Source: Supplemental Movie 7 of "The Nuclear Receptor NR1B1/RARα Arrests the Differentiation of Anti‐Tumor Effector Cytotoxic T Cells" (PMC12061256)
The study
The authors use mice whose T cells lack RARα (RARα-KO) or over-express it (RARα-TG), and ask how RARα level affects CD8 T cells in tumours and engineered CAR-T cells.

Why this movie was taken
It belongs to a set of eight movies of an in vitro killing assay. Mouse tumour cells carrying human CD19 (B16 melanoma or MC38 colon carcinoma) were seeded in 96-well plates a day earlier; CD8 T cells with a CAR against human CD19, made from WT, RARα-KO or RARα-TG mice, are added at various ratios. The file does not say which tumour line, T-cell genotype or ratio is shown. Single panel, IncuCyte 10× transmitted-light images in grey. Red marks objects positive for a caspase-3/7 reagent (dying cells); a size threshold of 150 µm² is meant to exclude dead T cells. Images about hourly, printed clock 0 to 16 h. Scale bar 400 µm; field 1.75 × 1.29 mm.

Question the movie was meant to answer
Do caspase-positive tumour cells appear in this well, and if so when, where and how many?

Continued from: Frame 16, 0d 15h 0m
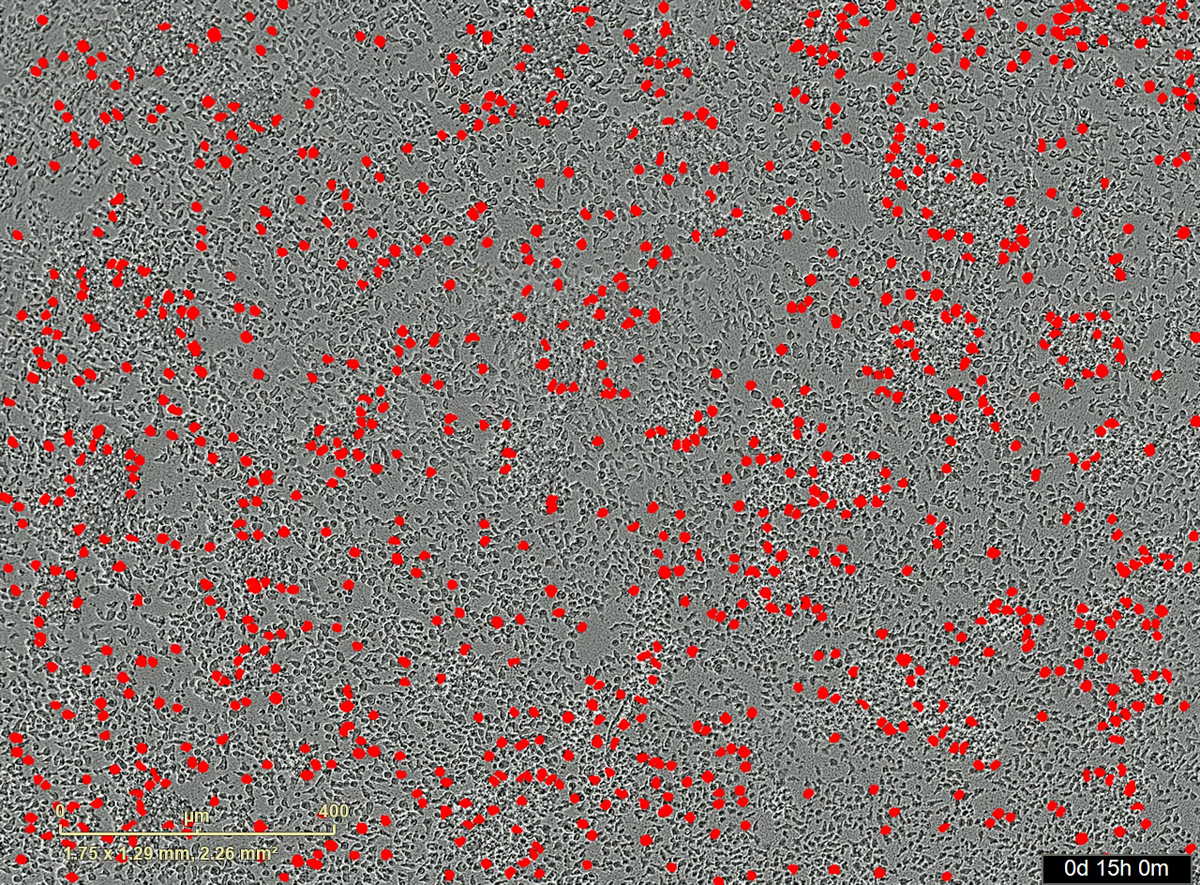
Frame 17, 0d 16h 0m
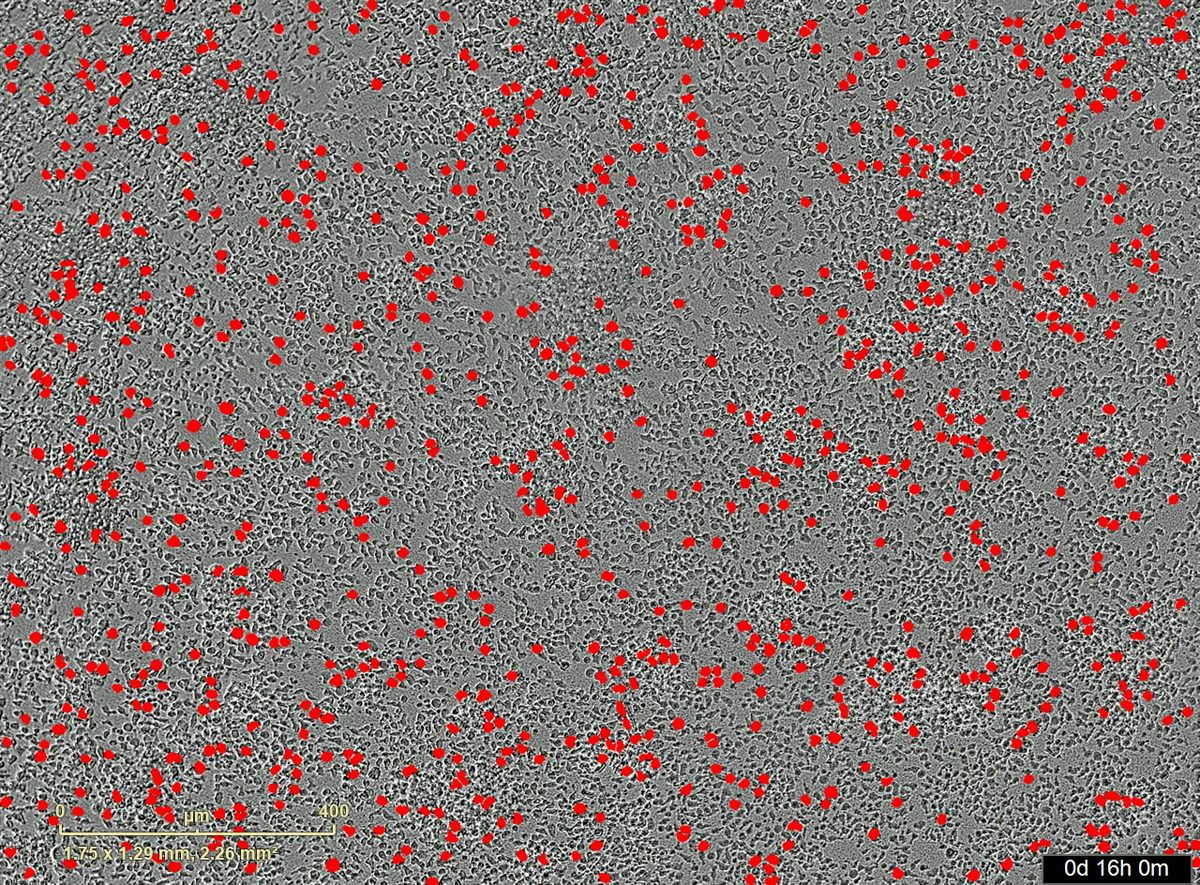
The CAR T-cell reaction ends the movie in its late phase: the caspase-positive count is about 850, level with 15 h, so new apoptosis still at most replaces dying cells being lost. Clusters on the right half have shifted and changed outline, and the individual partial rings there are mostly broken up. Marks nonetheless remain enriched just inside cluster edges across the layer, so dying cells are exchanged while the rim tendency persists.

Unmarked T cells now cover almost everything: open surface is only about 3% of the field, against about 15% at 5 h. T cells have spread out of the clusters, divided, or both. Some in the right half look rounder than an hour ago, but their mean elongation across the layer has not changed, so a general loss of polarity is not supported.

Over 16 h, marks appeared by 1 h across the layer, rose fastest from 3 to 6 h as the tumour sheet broke up, peaked near 1,350 at 7-8 h, then fell by over a third. Effective CAR T-cell killing is the likeliest explanation. No spread tumour cells visibly regrow, but hidden survivors, the share of dying T cells and any RARα effect remain unresolved.

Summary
CD8 CAR T cells recognise CD19 on the tumour cells. In such cells generally, perforin and granzymes delivered at the synapse activate caspase-3 in the target. At 0 h the tumour cells form a healthy, spread, unmarked layer, probably before T cells were added. By 1 h thousands of small, polarised T cells cover it, and about 45 caspase-positive objects appear, not far above the 30 in a companion well with no visible T cells. The layer breaks up by 3 h (about 250 marks), and most of its spread cells are gone by 5 h (about 950) as T cells gather in clusters. Marks peak near 1,350 at 7-8 h, then fall in steps to about 850 by 16 h. Scarcity of targets probably ends the rise, after which dying cells break up, detach or lose signal faster than new ones appear. Unmarked T cells stay abundant and refill the cleared surface, so mass killer death is unlikely. In the companion well without visible T cells the tumour layer grows on and marks dwindle to a handful, which makes CAR T-cell killing the best explanation, although no well is identified as CAR-negative.

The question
The movie answers this partly. Caspase-positive objects clearly appear: none at 0 h, about 45 at 1 h, 85 at 2 h, 250 at 3 h, 630 at 4 h, 950 at 5 h, 1,270 at 6 h, a peak of 1,330-1,360 at 7-8 h, about 1,000 at 11 h and 850 at 16 h. They are scattered across the layer from the start, then gather in and around T-cell clusters. Many are probably tumour cells, because the attached layer disappears as marks rise (0, 3 and 5 h) but persists where T cells are absent. However, individual marks cannot be assigned to tumour or T cell, and crowding makes counts approximate. They are net numbers, not total kills. Two companion wells with roughly a third as many T cells rise more slowly and reach about 900-1,100 only at 16 h, which would fit a dose effect, but tumour line, genotype and ratio are unstated, so no RARα effect can be read.

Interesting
1. Tumour cells seem to lose their spread shape before caspase marks catch up: cell-free surface doubles from 2 to 3 h and then pauses while marks rise two and a half times from 3 to 4 h. Early retraction, perforin lysis or delayed reagent signal could explain this. Moderate confidence. Test with labelled tumour cells, a membrane-permeability dye, minute-scale imaging, and caspase or perforin inhibition.

2. From 12 h to 16 h, marks are about half again as dense at the rims of T-cell clusters as chance would give, although individual rings disperse within an hour and cores are not free of marks. Adherent living T cells may push dying cells outward, or death may occur at the edge. Low to moderate confidence. Test by tracking two-colour cells confocally, with and without LFA-1 blockade.

3. T cells refill the surface they cleared: open surface falls from about 15% of the field at 5 h to 3% at 16 h, with no tumour cells visibly regrowing, and visible unmarked small cells rise by about a fifth after 7 h. The two wells with fewer T cells show no such filling. Dispersal from clusters once targets run out, T-cell division, or both could explain it; sharper focus may add to the cell count. Moderate confidence in the filling, low in its cause. Test with a division dye and a nuclear label in the T cells.

